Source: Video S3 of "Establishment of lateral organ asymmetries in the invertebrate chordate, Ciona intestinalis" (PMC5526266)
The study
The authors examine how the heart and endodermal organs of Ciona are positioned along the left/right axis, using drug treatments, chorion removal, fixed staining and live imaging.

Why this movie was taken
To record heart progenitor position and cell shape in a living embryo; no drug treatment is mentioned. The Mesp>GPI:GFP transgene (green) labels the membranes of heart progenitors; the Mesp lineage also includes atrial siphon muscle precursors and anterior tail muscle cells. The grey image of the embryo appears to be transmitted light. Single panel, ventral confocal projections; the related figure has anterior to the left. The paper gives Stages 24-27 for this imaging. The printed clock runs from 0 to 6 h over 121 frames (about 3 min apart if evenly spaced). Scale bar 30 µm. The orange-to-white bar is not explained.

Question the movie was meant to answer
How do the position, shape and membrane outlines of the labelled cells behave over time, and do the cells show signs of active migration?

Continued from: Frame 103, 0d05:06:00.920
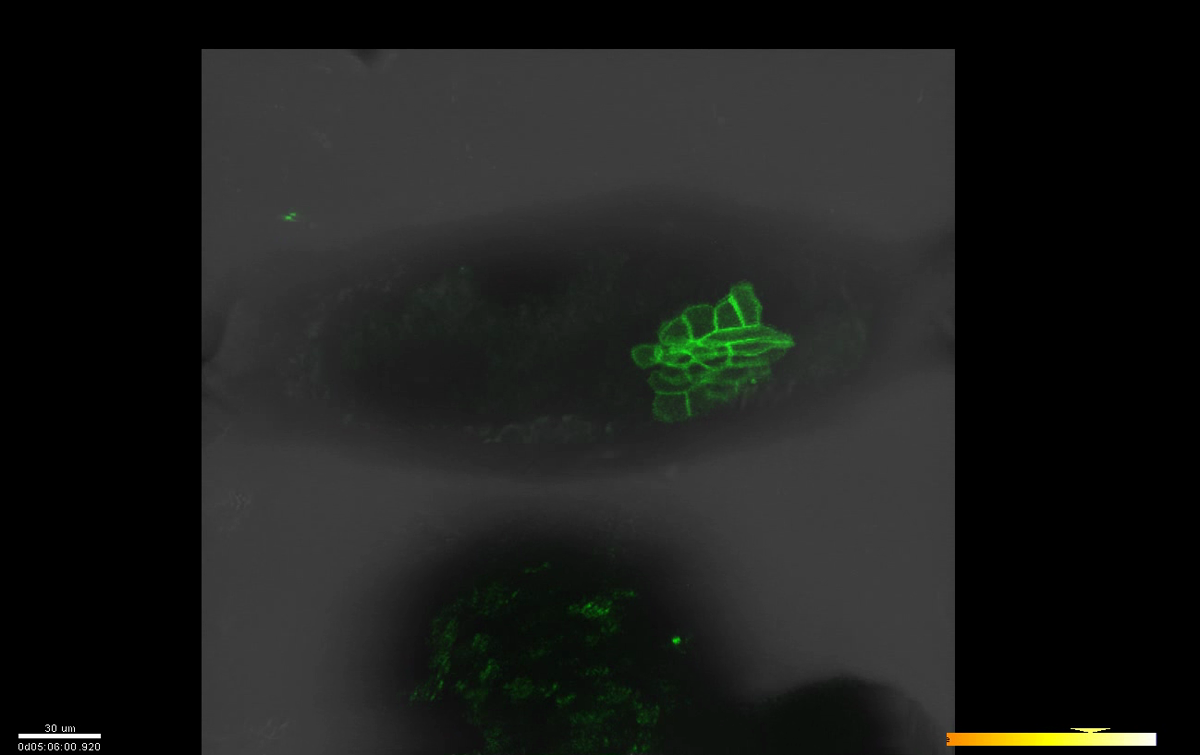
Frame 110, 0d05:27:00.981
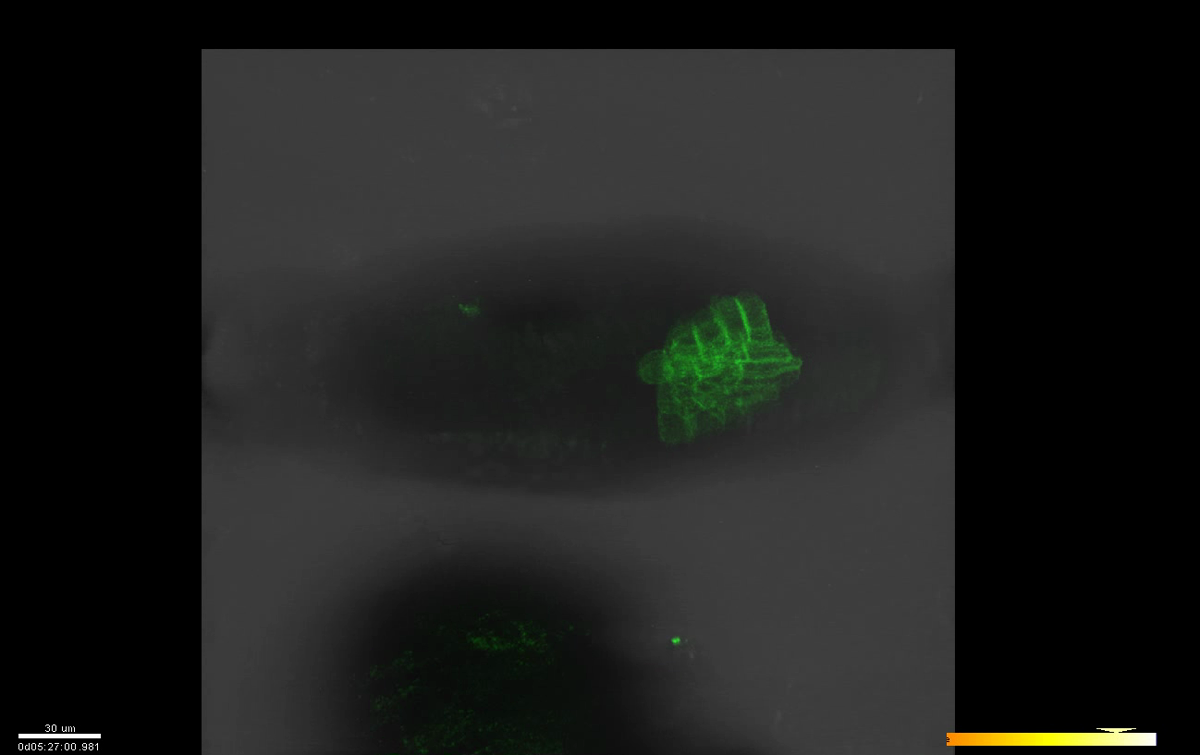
The outer left daughter stays in the lateral row instead of leaving. Its finger holds its reach until about 5:18; then its sister elongates sideways to match, and by 5:24 the two are flush, though both still stand about 4 µm proud of the anterior pair. The bright shared wall persists. This weakens my earlier suggestion that siphon muscle departure was starting; adhesion and packing between post-mitotic daughters explain the change better.

The left posterior second heart precursor has probably divided. Its strip develops a compact, rounded front part at 5:15-5:18 and a cross wall by 5:21, more than half an hour after the anterior one, so anterior still precedes posterior. A short wall in the right lateral row from about 5:09 indicates that the posterior right lateral cell has also divided.

By 5:27 the embryo has abruptly shifted, and probably rolled, by about 6 µm. The neighbour moves too while a fixed speck stays put, so muscle twitching or contact is a likely cause. Movement blurs every outline in this frame, so the two sides cannot be compared. The cluster stays about 60 µm long, and its rounded front cell and tapered rear tip persist without advancing, so there is still no directed migration.

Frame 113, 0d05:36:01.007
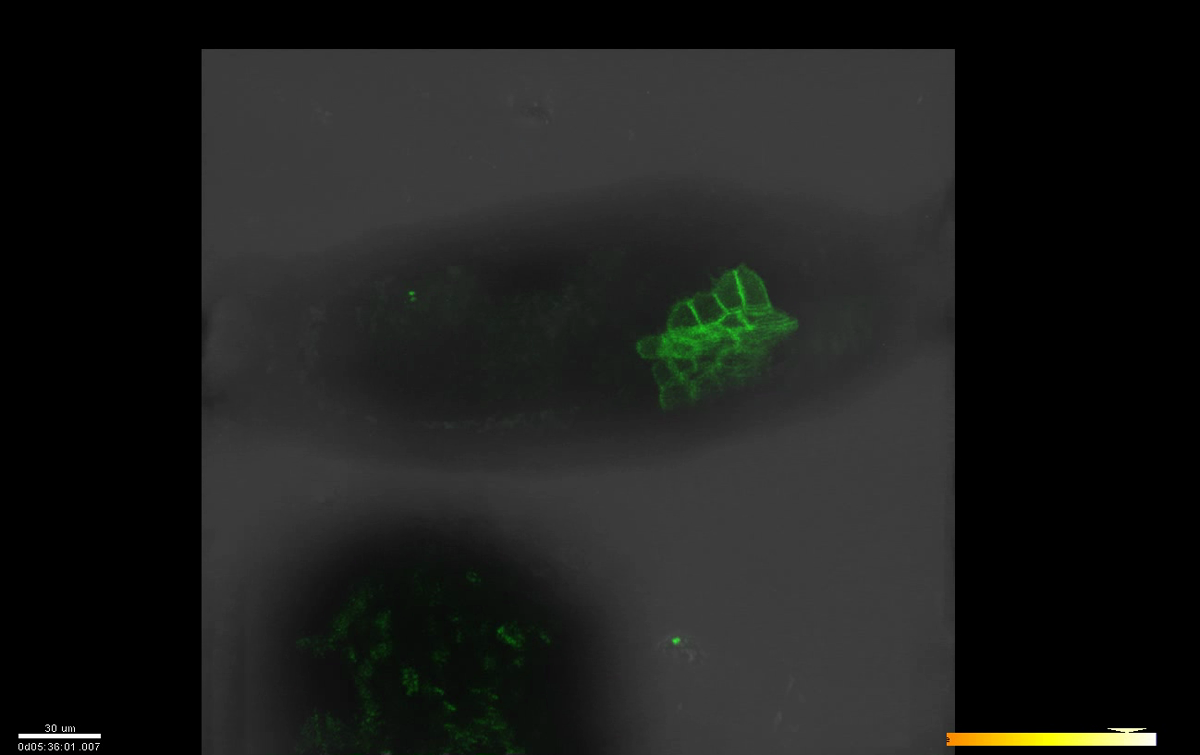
The twitching embryo moves again, and the heart field rides along with its cell arrangement intact. The left lateral row keeps the four siphon muscle candidates, separated by three bright shared walls, that the two third divisions had produced by 4:48. Three short walls along the right lateral edge at 5:30 suggest that the right side has probably reached four as well. In other studies, each side of the larva holds four cells expressing the siphon muscle determinant beside six heart precursors (PMC3849182); position and number fit here, but the GFP cannot confirm fate.

By 5:36 the two rearmost left lateral cells bulge outward as a pair, reaching about 6-8 µm farther out than the anterior pair, with a few fine spikes along the outer margin of the row. The spikes may be filopodia, but the pair stays joined, and the changing view could exaggerate the bulge, so departure has still not begun.

The trunk tilts and moves sideways by about 8 µm, carrying the cluster with it, probably through muscle twitching or contact with the neighbour. Right-side outlines blur again after briefly sharpening at 5:30, as movement and viewing angle change. The rounded front cell and tapered midline strips persist without advancing, again suggesting passive transport.

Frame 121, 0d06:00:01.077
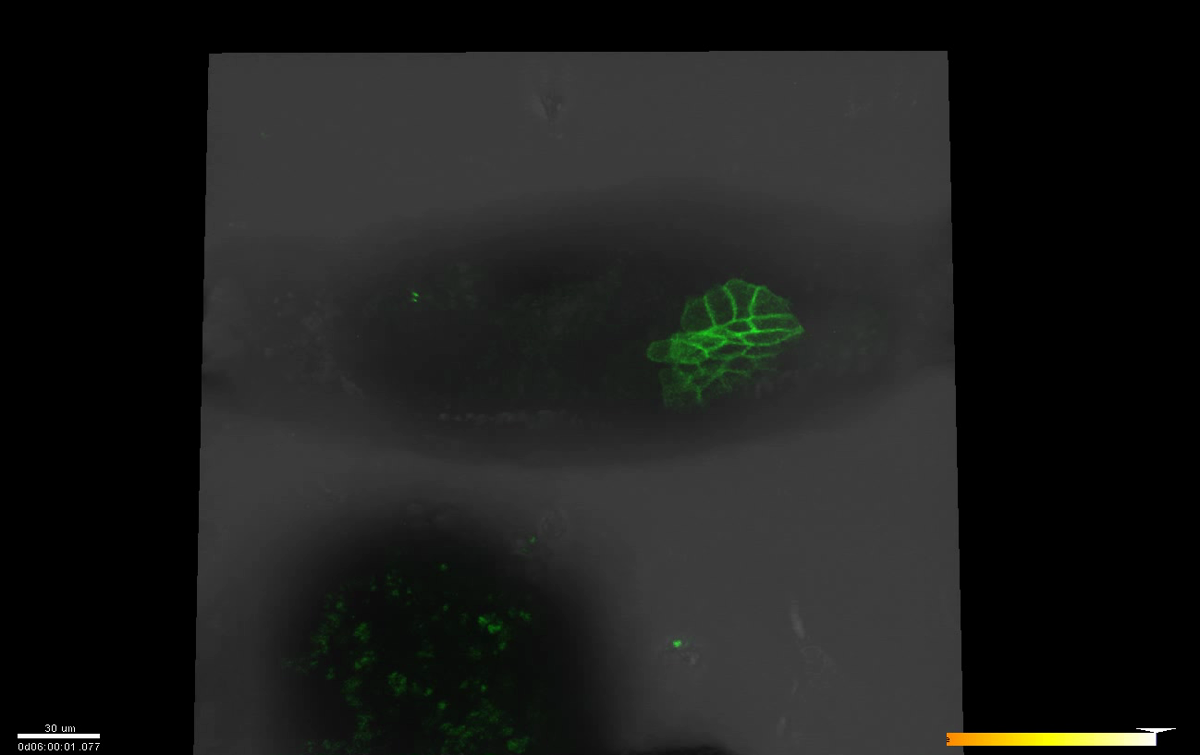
The heart progenitors settle into a tighter, epithelium-like sheet, and no cell leaves. The two rearmost left lateral cells lose part of their outward bulge: their outer edge draws in from about 24 to 20 µm from the cluster's long axis by 5:57. The rear one spreads tailward, so the four siphon muscle candidates form a rounded fan beside the medial strips, still widest toward the rear. The fine spikes become less evident too, so the bulge was probably transient protrusion or an effect of viewing angle rather than departure. The rendered view tilts at the very end, but the bulge had already shrunk.

Medial cells resolve as elongated polygons with sharp shared walls, probably because the embryo lies steadier and adhesion holds neighbours together. Smaller, dimmer right-side outlines reappear, again pointing to depth or tilt. The cluster stays near 58 µm long, and its rounded front cell persists without towing the group.

Over six hours, division, packing and stretching explain most of the change. Apart from a small headward shift in the first 45 minutes, which tilt could also explain, brief protrusions suggest active cell surfaces, but the film shows no sustained directed migration.

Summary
The *Ciona* trunk ventral cells build a heart field mainly by unequal division, then packing and stretching. At 0:00 they form two groups flanking the ventral midline, which move roughly 5-7 µm headward in the first 45 minutes. By about 1:06, each visible founder has budded a small medial daughter, and these daughters bridge the midline. Between 1:45 and 2:42 the large lateral cells divide again, giving roughly twelve cells. In other studies, medial daughters become heart and the outermost cells become atrial siphon muscle (PMC5809146); GPI:GFP marks lineage here, not fate.

From about 2:45 the cells lengthen along the body axis as the trunk elongates, and the cluster grows from about 38 µm at 3:00 to 55 µm at 4:18. Medial first heart precursors divide from 3:36 to about 4:36, and the left second heart precursors at 4:42 and probably 5:21. Third divisions of the lateral cells (4:18 to about 5:06) leave four siphon muscle candidates on the left and probably four on the right. A lateral finger (4:51-5:18) ends flush with its sister by 5:24. Twitching or contact with a neighbour shifts the embryo from 4:21. By 6:00 the cells form a tight sheet, and none has left.

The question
The movie answers this partly. Position and shape are clear: paired groups (0:00) join across the midline (0:45-1:30), remain in the ventral trunk, and change from rounded cells to polygons (2:15), then to long strips (4:18). Outlines stay continuous, rounding at division and flattening afterwards. The cluster's centre moves from about 5 µm left of the trunk outline's midline at 0:00 to 7-9 µm right of it by 3:00, and stays to the right; this could be a left/right displacement or a roll of the embryo.

Sustained active migration is not shown. The early headward shift may be the end of trunk ventral cell migration, but shows no clear leading protrusion and could be tilt. Small points, the tailward tip (4:18) and the lateral finger suggest active surfaces, but none is followed by sustained advance or departure. Tailward extension accompanies trunk growth, so pulling and being pulled cannot be separated. Embryo shifts, projection and dim right-side outlines limit the late frames.

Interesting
1. The presumed left side divides about 20-40 minutes before the right in successive rounds, medial cells included, while anterior cells usually precede posterior ones. The left also leads in the embryo of video S2, but in video S4 the right side goes first in the second division, by a few to about 15 minutes, and its posterior cell leads. I am sure of the lag here, but it is not a fixed left/right rule; each side may simply inherit its own timing. Timing divisions in many embryos, with and without the chorion, would test this.

2. The left posterior lateral cell gives up its tailward point before rounding at 4:42, and its outer daughter then extends a finger that its sister later matches. Mitosis may reset adhesion and polarity. I am moderately confident. Live actin and matrix-adhesion reporters, plus a mitotic block in this lineage, would test it.

3. One rounded cell sits ahead of the cluster near the midline from 4:42 to 6:00 without towing the group. It appears within three minutes as the frontmost left cell, round at 4:39, divides, so division placed it there. I am fairly sure of its origin, but not of why it stays out; weak adhesion to its neighbours or crowding behind it are possible. Mosaic single-cell labelling and laser cuts at its contacts would distinguish these.

